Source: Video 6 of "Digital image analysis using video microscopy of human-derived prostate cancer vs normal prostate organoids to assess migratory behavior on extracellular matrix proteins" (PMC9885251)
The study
The authors place living prostate organoids, grown from needle cores of tumor or matched normal tissue of prostate cancer patients, on dishes coated with Laminin-332 or Laminin-511, and follow their outline (circularity) by time-lapse imaging.

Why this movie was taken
It is a representative recording for the cell-line comparison. A spheroid of RWPE-1, a nontumorigenic immortalized line from normal adult human prostate epithelium, was grown in 3D, removed from Matrigel and plated on glass coated with Laminin-511, a laminin found on smooth muscle and nerves in the gland. Single grayscale panel; no fluorescent marker is described. One frame per hour; the printed clock runs from 0 to 34 hr (the methods say up to 24 hr). Kept at 37°C, 5% CO2. Scale bar 100 µm.

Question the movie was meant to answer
What happens to the shape of the spheroid and its cells over time on this substrate, if anything, and when?

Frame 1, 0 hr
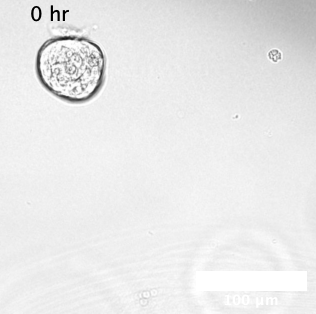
The RWPE-1 spheroid is a ball of nontumorigenic prostate epithelial cells, and at 0 hr it is still compact and rounded, with no clear spreading onto the laminin. In 3D culture these cells typically hold together through E-cadherin junctions and contractile cortical actin, which pull the cluster toward a small, smooth surface, while integrins such as α6β1, α3β1 and α6β4 bind the laminins around them. Taking the spheroid out of Matrigel and setting it on Laminin-511 replaces contact on all sides with adhesion from below. The experiment asks which wins: cohesion, which would keep the outline circular, or integrin adhesion and Rac-driven protrusion, which would flatten the ball and draw cells outward.

For now cohesion dominates. The spheroid is about 60 µm across, and its cells share one smooth, strongly refracting border, as expected of a thick body standing up from the glass; individual cells are hard to separate inside it, and no open lumen is evident. The faint, ragged material along one edge could be leftover matrix, shed cell debris or a first thin protrusion; one frame cannot decide. The granular body about 12 µm wide lying apart is probably a lone, dying cell. The surrounding substrate is otherwise open for spreading.

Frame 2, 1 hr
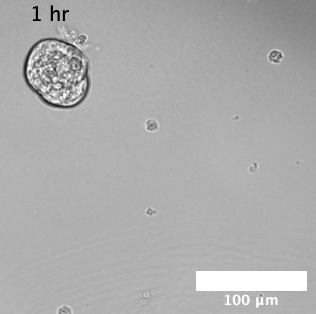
The spheroid is still a cohesive ball, not yet spreading: it remains about 60 µm across behind a thick, refracting border, with no flat lamella on the laminin. Its contour has nevertheless become less even. A notch on one flank and a shallow flattening nearly opposite give it a slight waist, probably where cell groups bulge against each other as cortical tension and junctional pull readjust after the surrounding Matrigel is lost. A rotated or refocused view of an already lobed body could look similar.

The spheroid has also shifted roughly 13 µm while the isolated granular cell stayed put, so stage drift is unlikely. It probably rolled or slid, its integrin contacts still too few to anchor it.

The ragged edge material now includes compact granular bodies and did not follow the spheroid, favouring loose cells or debris over a protrusion. Other small rounded bodies have come into view, probably stray cells settling from the medium, and none is visibly spread.

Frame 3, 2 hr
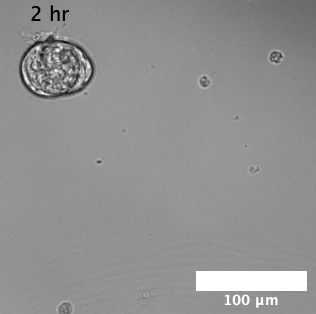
The spheroid is still governed by cohesion: it has reshaped without spreading. The waist has gone and the cells now share a smooth oval outline, about 67 by 54 µm, behind an unbroken refracting border, with no lamella on the laminin. Junctional tension and cortical actomyosin have probably evened out the bulges, although a turned, lobed body could look just as smooth from this side.

Turning is plausible, because the ragged material has moved around the upper edge and now meets the border at a small dark point. That corrects my earlier view that it was not following the spheroid: some of it is probably tethered. The spheroid's centre shifted only about 4 µm, so it may be gaining footing, but one interval cannot show firm adhesion.

A paler rim now surrounds a granular core, suggesting an outer cell layer, or merely a different focal plane.

A stray cell, apparently the same one, has moved about 60 µm carrying a thin-walled bleb, so it is probably dying and unattached.

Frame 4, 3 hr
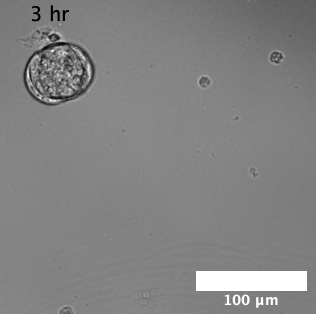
The spheroid is still rounding up rather than spreading. Its outline goes from about 67 by 53 µm to 63 by 56 µm with almost no change in projected area, and no lamella reaches onto the laminin. Cohesive tension is probably drawing the oval toward a sphere, although a slight turn of an uneven body would give the same result. A drift of about 4 µm, while the stray cells hold their places, suggests that integrin contacts do not yet anchor it firmly.

The pale rim is now clearer and more continuous around a granular core whose cells are harder to tell apart. This favours an outer epithelial layer wrapped around packed inner cells, but focus may contribute and no lumen is evident.

The dark point at the border now appears as a rounded body about 10 µm wide, probably a shed cell among debris. The spheroid has drawn slightly away from it, weakening my tether idea.

The blebbed stray cell stayed put. Its bleb has shrunk to a faint, shallow arc on another side of the cell, so it has probably mostly retracted, though a turn of the cell could hide part of it.

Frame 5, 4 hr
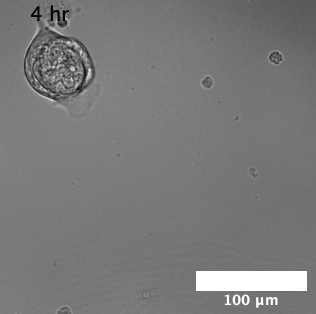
The spheroid's outer epithelial cells have begun to protrude onto the Laminin-511, between 3 and 4 hr, while the mass itself has not spread: the projected area of the body is unchanged. On one flank a thin, nearly transparent fan about 30 µm wide extends roughly 15–20 µm beyond the body, most likely a lamella. A large bleb is possible, but would probably look rounder and more refractile. On nearly the opposite side the rim is drawn into a tapered point with concave flanks, suggesting cells pulling against a new attachment.

Integrin binding has probably triggered Rac- and Arp2/3-driven actin assembly at the fan, while myosin tension and cell junctions hold the rest together. The granular core stays rounded, so the outer layer is deforming first. The border has become less refractile while the stray cells look the same, which fits local thinning of that outer layer as it is drawn out; cell outlines also show better inside, though focus may help.

The loose debris moved away about as far as the point advanced, so it was probably pushed or carried. The stray cells remain rounded.

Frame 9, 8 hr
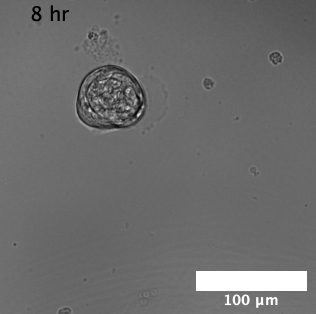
The spheroid is migrating as a unit, not flattening. Between 4 and 8 hr it travels about 55 µm while nearby stray cells stay put, and its body remains compact, about 62 by 57 µm. It first heads toward the side that bore the fan, then curves. It covers roughly 15 µm in the first hour and 20 µm in the second, then slows to about 11 µm per hour.

The outer cells repeatedly remake their protrusions on the side toward which the mass moves. At 5 hr a faint fan persists, now on the leading flank, beside a new pointed extension. By 6 hr both are gone except for small nubs, and the border, thinned at 4–5 hr, is strongly refracting again. A fan about 40 µm wide is back on the leading flank at 7 hr and reaches about 50 µm wide and 20 µm long by 8 hr. Rac-driven actin growth on laminin-bound integrins probably provides grip, with junctions transmitting the force. The longest step comes as the protrusions withdraw, suggesting that the mass contracts onto its front adhesions after spreading; rolling may also contribute.

The tapered point had withdrawn by 5 hr, so it was probably a trailing attachment letting go. The debris follows the spheroid until 6 hr, then shifts back several micrometres as the spheroid moves on, as loosely attached, stretchy matrix would.

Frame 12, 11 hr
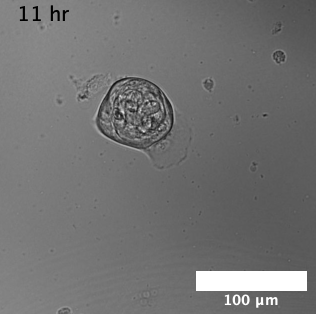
The spheroid is changing from travelling to anchoring and beginning to flatten. It advances about 14 µm by 9 hr and 12 µm by 10 hr, then only about 3 µm by 11 hr. As it slows, the body widens from about 62 by 58 to 69 by 64 µm. Inner cell outlines become clearer, fitting a thinner body, though focus may contribute.

The outer cells swing their lamella around the leading flank by 9 hr, and the path bends the same way, strengthening traction over passive rolling. By 11 hr the lamella reaches about 25 µm; granular material at its base may be a cell body entering it or overlying debris. From 10 hr a pointed trailing corner and straight lower flank suggest actomyosin tension between adhesions at opposite ends, which could stall movement.

The debris moves again after 9 hr, compacting toward the spheroid even as it nearly stops, so an elastic matrix tether or active cell pulling now seems likelier than simple towing.

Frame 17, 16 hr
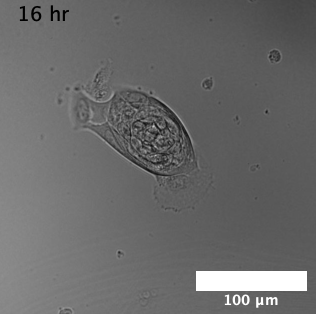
The spheroid is being drawn out between cells spreading at opposite ends. Up to 12 hr it is still nearly round. By 13 hr a flat cell extends about 30 µm from the former trailing corner, which supports an adhesion there. The main stretch follows between 14 and 16 hr, when the compact body becomes a spindle of about 100 by 55 µm.

The lamella at the other end, now about 50 µm wide, holds an oval granular area that has been clearer since 13 hr. This is probably a nucleus, so the granular material noted at 11 hr was likely a cell body rather than debris. By 16 hr the opposite cell also shows a nucleus-like oval, and strands with concave edges join it to the mass, suggesting actomyosin tension carried through intact junctions. No cell has detached.

Cell outlines near that end are now distinct, fitting local thinning, while the core remains thick and packed. Opposing traction probably elongates the cluster; neighbour exchange inside it could contribute.

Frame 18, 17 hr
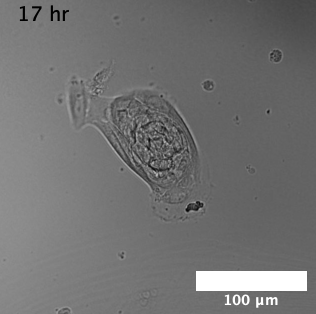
The spheroid's packed cells are now bulging forward into the leading lamella, not only being stretched between the two ends. The sharp dark border that separated body from lamella at 16 hr is gone. The packed cells extend about 10 µm past it, behind an oval, probably the same nucleus, that has moved about as far. The lamella's front advances roughly 8 µm, so integrin-based traction probably draws the mass forward through intact junctions while the edge keeps protruding. The softer refraction along this end suggests local thinning, but the core stays thick, focus may contribute, and one hour cannot show lasting flattening.

The opposite cell stays attached and lengthens to about 45 µm across the pull. The web joining it to the body is broader, and its deeply concave upper edge has straightened, so the web is probably spreading on the laminin rather than shrinking into a strand.

A dark clump about 16 µm long appears abruptly on the lamella. It is probably settled debris, with a condensed dying cell less likely.

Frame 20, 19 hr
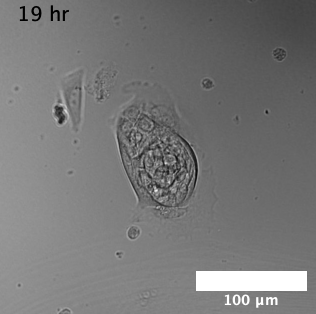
The spheroid loses its link to the opposite cell: cell–cell contact gives way under opposing traction. By 18 hr the thick lower band has withdrawn into the mass and the web has narrowed to a concave-edged neck; by 19 hr about 28 µm of open substrate separates them. The separated cell stays flat and becomes a spindle-like triangle about 57 µm long, so its laminin adhesions probably outlasted its junctions, whether these ruptured or were released. This corrects my 17 hr reading of a spreading web. The loose debris stays beside this cell.

The outer cells now spread elsewhere. A ruffled lamella appears at the upper end by 18 hr, reaching about 20 µm with nucleus-like ovals at its base by 19 hr, while the leading lamella advances about 15 µm and broadens along its flank. Yet a sharp border again separates the thick core from that lamella, so flattening is only peripheral. The dark clump has left the lamella, and a similar one appears beside the separated cell, favouring mobile debris.

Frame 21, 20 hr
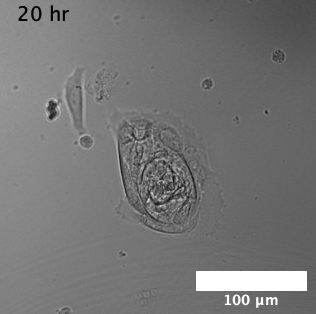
The spheroid resumes moving toward its leading end, redistributing its outer cells as it goes. The thick lower border advances about 24 µm, almost to where the lamella's front had been, and the packed core follows by roughly 10–15 µm. The lamella's nucleus-like oval is no longer separate, and a smooth crescent of cells now bounds this end. The mass has probably been pulled onto or merged with its leading cell, though that cell could also have retracted or shifted sideways.

At the opposite end, the ruffled lamella withdraws about 25 µm, so its spreading was transient; losing the link to the separated cell may have relieved resistance to forward traction. Outer cells now spread mainly along one flank, where the lamella advances about 8 µm and ovals, probably nuclei, appear beyond the thick border. This suggests a peripheral sheet, not just protrusions.

The separated cell narrows into a spindle but remains attached. A rounded cell now at its tip is probably the unattached one formerly below the spheroid.

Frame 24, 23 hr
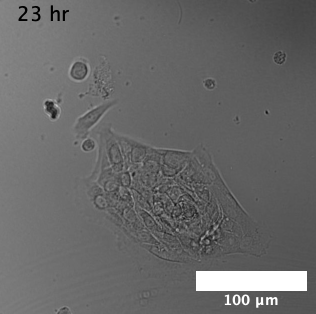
The spheroid collapses from a raised mass into a cohesive epithelial sheet: adhesion to Laminin-511 now outweighs the tension that kept it compact. Flattening begins abruptly. By 21 hr the thick border has opened on most sides and nucleus-like ovals appear through the periphery. The packed core persists as a ring until 22 hr, then largely dissolves into flat cells by 23 hr. The footprint grows roughly 1.3-fold, to about 12,000 µm², nearly all of it by 21 hr. This is too fast for proliferation alone; outer cells probably spread and thin first, and inner ones then intercalate downward onto the laminin with little further gain in area.

Cell junctions mostly hold. Straight, bright edges between corners suggest contractile actin cables, while the leading corner advances about 50 µm, mostly after 22 hr. The refractile granules nearby may be vesicles or trapped cell debris.

The separated cell shortens by 21 hr; a smooth sphere about 17 µm wide lies nearby at 22 hr, and a sphere of about 13 µm plus a spindle cell at 23 hr. The second sphere has roughly half the volume of the first, so mitotic rounding and division is plausible, but detachment plus a new cell leaving the sheet's withdrawn corner could also explain this.

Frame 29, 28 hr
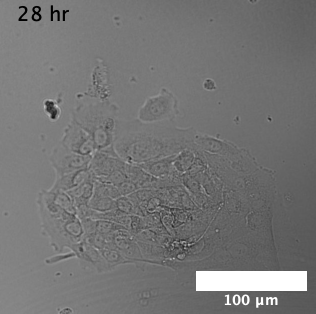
The spheroid has become an epithelial sheet spreading outward on several sides, no longer moving mainly toward one end. From 23 to 28 hr its footprint roughly doubles, to about 25,000 µm², while the raised core shrinks to a few overlapping cells. Inner cells probably keep moving down onto the Laminin-511 as outer cells flatten; proliferation may add little over five hours.

Until 25 hr, taut concave edges between corners suggest contractile cables. Ruffled lamellae then fill the upper concavity by 27 hr and the leading one abruptly by 28 hr, as Rac-driven protrusion probably overcomes edge tension. The leading corner extends, then withdraws once its flank fills in. Cells there become very broad and thin, while those opposite stay smaller with clear borders, so cohesion persists.

By 24 hr one spread cell replaces the outside sphere and spindle, so division remains unproven. It crawls to the sheet, apparently touching by 26 hr, but is distinct again at 27 hr.

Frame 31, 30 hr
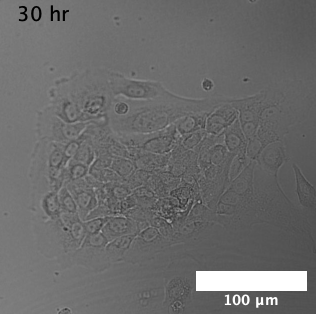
The spheroid's cells now spread as a sheet on nearly every side, and the sheet's footprint grows from about 25,000 to roughly 35,000 µm², with part of its leading side now reaching the edge of view. Broad, ruffled lamellae fill the trailing concavity by 29 hr and extend along the lower border, as Rac-driven protrusion probably keeps overcoming edge tension. The upper edge instead advances about 25 µm as a smooth concave arc, suggesting that an actomyosin cable persists while corner cells pull it forward.

The trailing cells also overrun the ragged debris that had lain outside: it is bunched against their front at 29 hr and no longer lies there at 30 hr, when a granular patch sits among them. They have probably gathered it up; leading cells of spreading aggregates elsewhere ingest particles in their path (PMC5691206). The dark clump also disappears as the edge arrives, taken along or dislodged.

Compact nuclei and clear borders now occupy the thin leading region. Cells probably moved outward from the crowded interior, although focus may sharpen them. A few overlapping, granular cells remain where the core was.

The separate upper cell probably crawled along the edge and by 30 hr lies continuous with the sheet, consistent with restored junctions, though these are not labelled. A spindle cell beside the leading side and a granular cell below are newly visible; neither proves division.

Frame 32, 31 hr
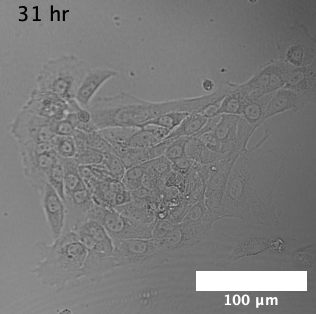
The sheet is being pulled apart toward opposite corners, redistributing its cells more than adding area. The upper trailing cells move outward together: a granular cell, the rounded body riding on the sheet and the cell above them each shift roughly 35–40 µm. Cells at the opposite upper corner stream outward in a narrow band, while fixed debris stays put. Between them, upper cells look longer along the pull and the smooth concave edge persists, fitting opposing integrin traction carried through junctions and an actomyosin cable.

The broad leading flank instead withdraws from the edge of view, leaving a notch crossed by thin strands, probably retraction fibres on lingering adhesions. One very flat cell there spans about 50 by 70 µm.

The upper cell is a distinct crescent with open substrate beside it, so my 30 hr suggestion of restored junctions looks premature. A granular rounded cell at the advancing corner could be mitotic or dying. The granular cell below probably crawled about 75 µm to reach its new position, if it is the same one.

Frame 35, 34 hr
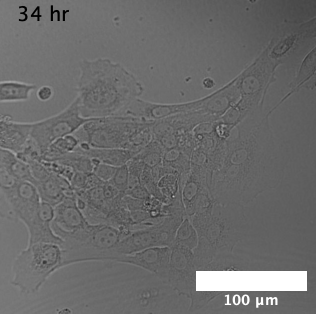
The sheet keeps opening outward, but single cells now leave its edges, so traction locally exceeds cohesion. Its trailing side passes out of view by 32 hr, so total area can no longer be measured. A spindle cell stands clear of the upper trailing side by 33 hr and is crossing the edge of view at 34 hr, the rounded body beside it. At the opposite corner another cell separates from the band, drawing out a tail of about 50 µm, probably held by lingering adhesions. The rounded cell there has respread by 32 hr, making death less likely; division remains unproven.

Most junctions hold. The lower border changes from ruffled to a taut arc, probably under actomyosin tension. Above, a broad cell fans out nearly 60 µm wide after 33 hr; a nucleus lies within it, so a whole cell has spread past the edge rather than a lamella alone. Flat cells refill the leading notch, so that withdrawal was temporary. The granular cell below probably joined the sheet, leaving its refractile clump behind.

Overall, the spheroid stayed a raised, cohesive mass until about 20 hr, travelling and elongating, then flattened and dispersed; nontumorigenic cells can migrate strongly here.

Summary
The RWPE-1 spheroid balances cohesion (probably E-cadherin junctions and cortical actomyosin) against integrin adhesion and actin-driven protrusion on laminin. None of these molecules is labelled. Cohesion dominates from 0 to 3 hr, when the cluster shifts and reshapes as a compact ball. At 4 hr outer cells extend a thin lamella, and by 8 hr the still-round mass has travelled about 55 µm, remaking its protrusions on the leading side. It slows by 11 hr. From 13 to 17 hr, cells spreading at opposite ends draw it into a spindle, with force probably carried through junctions. One end cell loses its link by 19 hr. The raised mass then collapses between 20 and 23 hr into a sheet of about 12,000 µm²: the periphery spreads first, by 21 hr, and inner cells probably then move down onto the substrate. The footprint reaches about 25,000 µm² at 28 hr and roughly 35,000 µm² at 30 hr, as the sheet overruns nearby debris. From 31 to 34 hr opposing traction stretches the sheet, and single cells leave its edges while most remain joined.

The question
The spheroid does change shape, from a round, cohesive ball to an irregular spreading sheet. Protrusion starts between 3 and 4 hr, strong elongation between 14 and 17 hr, and overall flattening between 20 and 23 hr; single cells leave the sheet mainly from 31 to 34 hr. The frames at 0, 4, 17, 23 and 34 hr show this sequence. The movie answers clearly what happens and when for this spheroid, up to about 30 hr; after that, cells leave view and area or circularity cannot be measured fully. It answers only partly for the substrate, because it shows one spheroid on one coating. The companion recordings argue against an effect special to Laminin-511: another, larger RWPE-1 spheroid on Laminin-332 (Video 5) also flattens, sooner, with several spread corners by about 8–10 hr and a broad sheet by about 16 hr. A normal organoid on Laminin-511 (Video 2) keeps moving as a ball until about 18 hr and opens by about 21–22 hr, much as here. These are single examples of different sizes, so the timing differences are not yet a substrate effect.

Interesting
1. The spheroid travels while nearly round (4–8 hr), so circularity would miss early migration. Movement is certain and lamella-driven traction likely, though the longest hourly step (5–6 hr) comes as protrusions withdraw, so contraction onto front adhesions or rolling may contribute. Centroid tracking at shorter intervals, nuclear labels and integrin α6 or α3 blocking would test this.

2. Collapse begins within about two hours of losing the link to the end cell (19 hr). Release of tension might trigger flattening, or adhesion may simply have matured. Confidence in a causal link is low, since the Laminin-332 spheroid and the normal organoid begin to flatten without a comparable loss being seen first. Laser-cutting such links in other spheroids, with myosin and F-actin reporters and confocal height measurements, would separate these.

3. Nontumorigenic cells differ within one sheet: broad, thin edge cells, compact central cells and departing spindle cells (23–34 hr). The shapes are clear; whether they reflect position, basal or luminal state, or partial epithelial–mesenchymal transition is unknown. Staining the tracked cells for p63, keratins 5 and 8, E-cadherin and vimentin would help, and lineage tracking with a cell-cycle reporter would show whether division contributes.

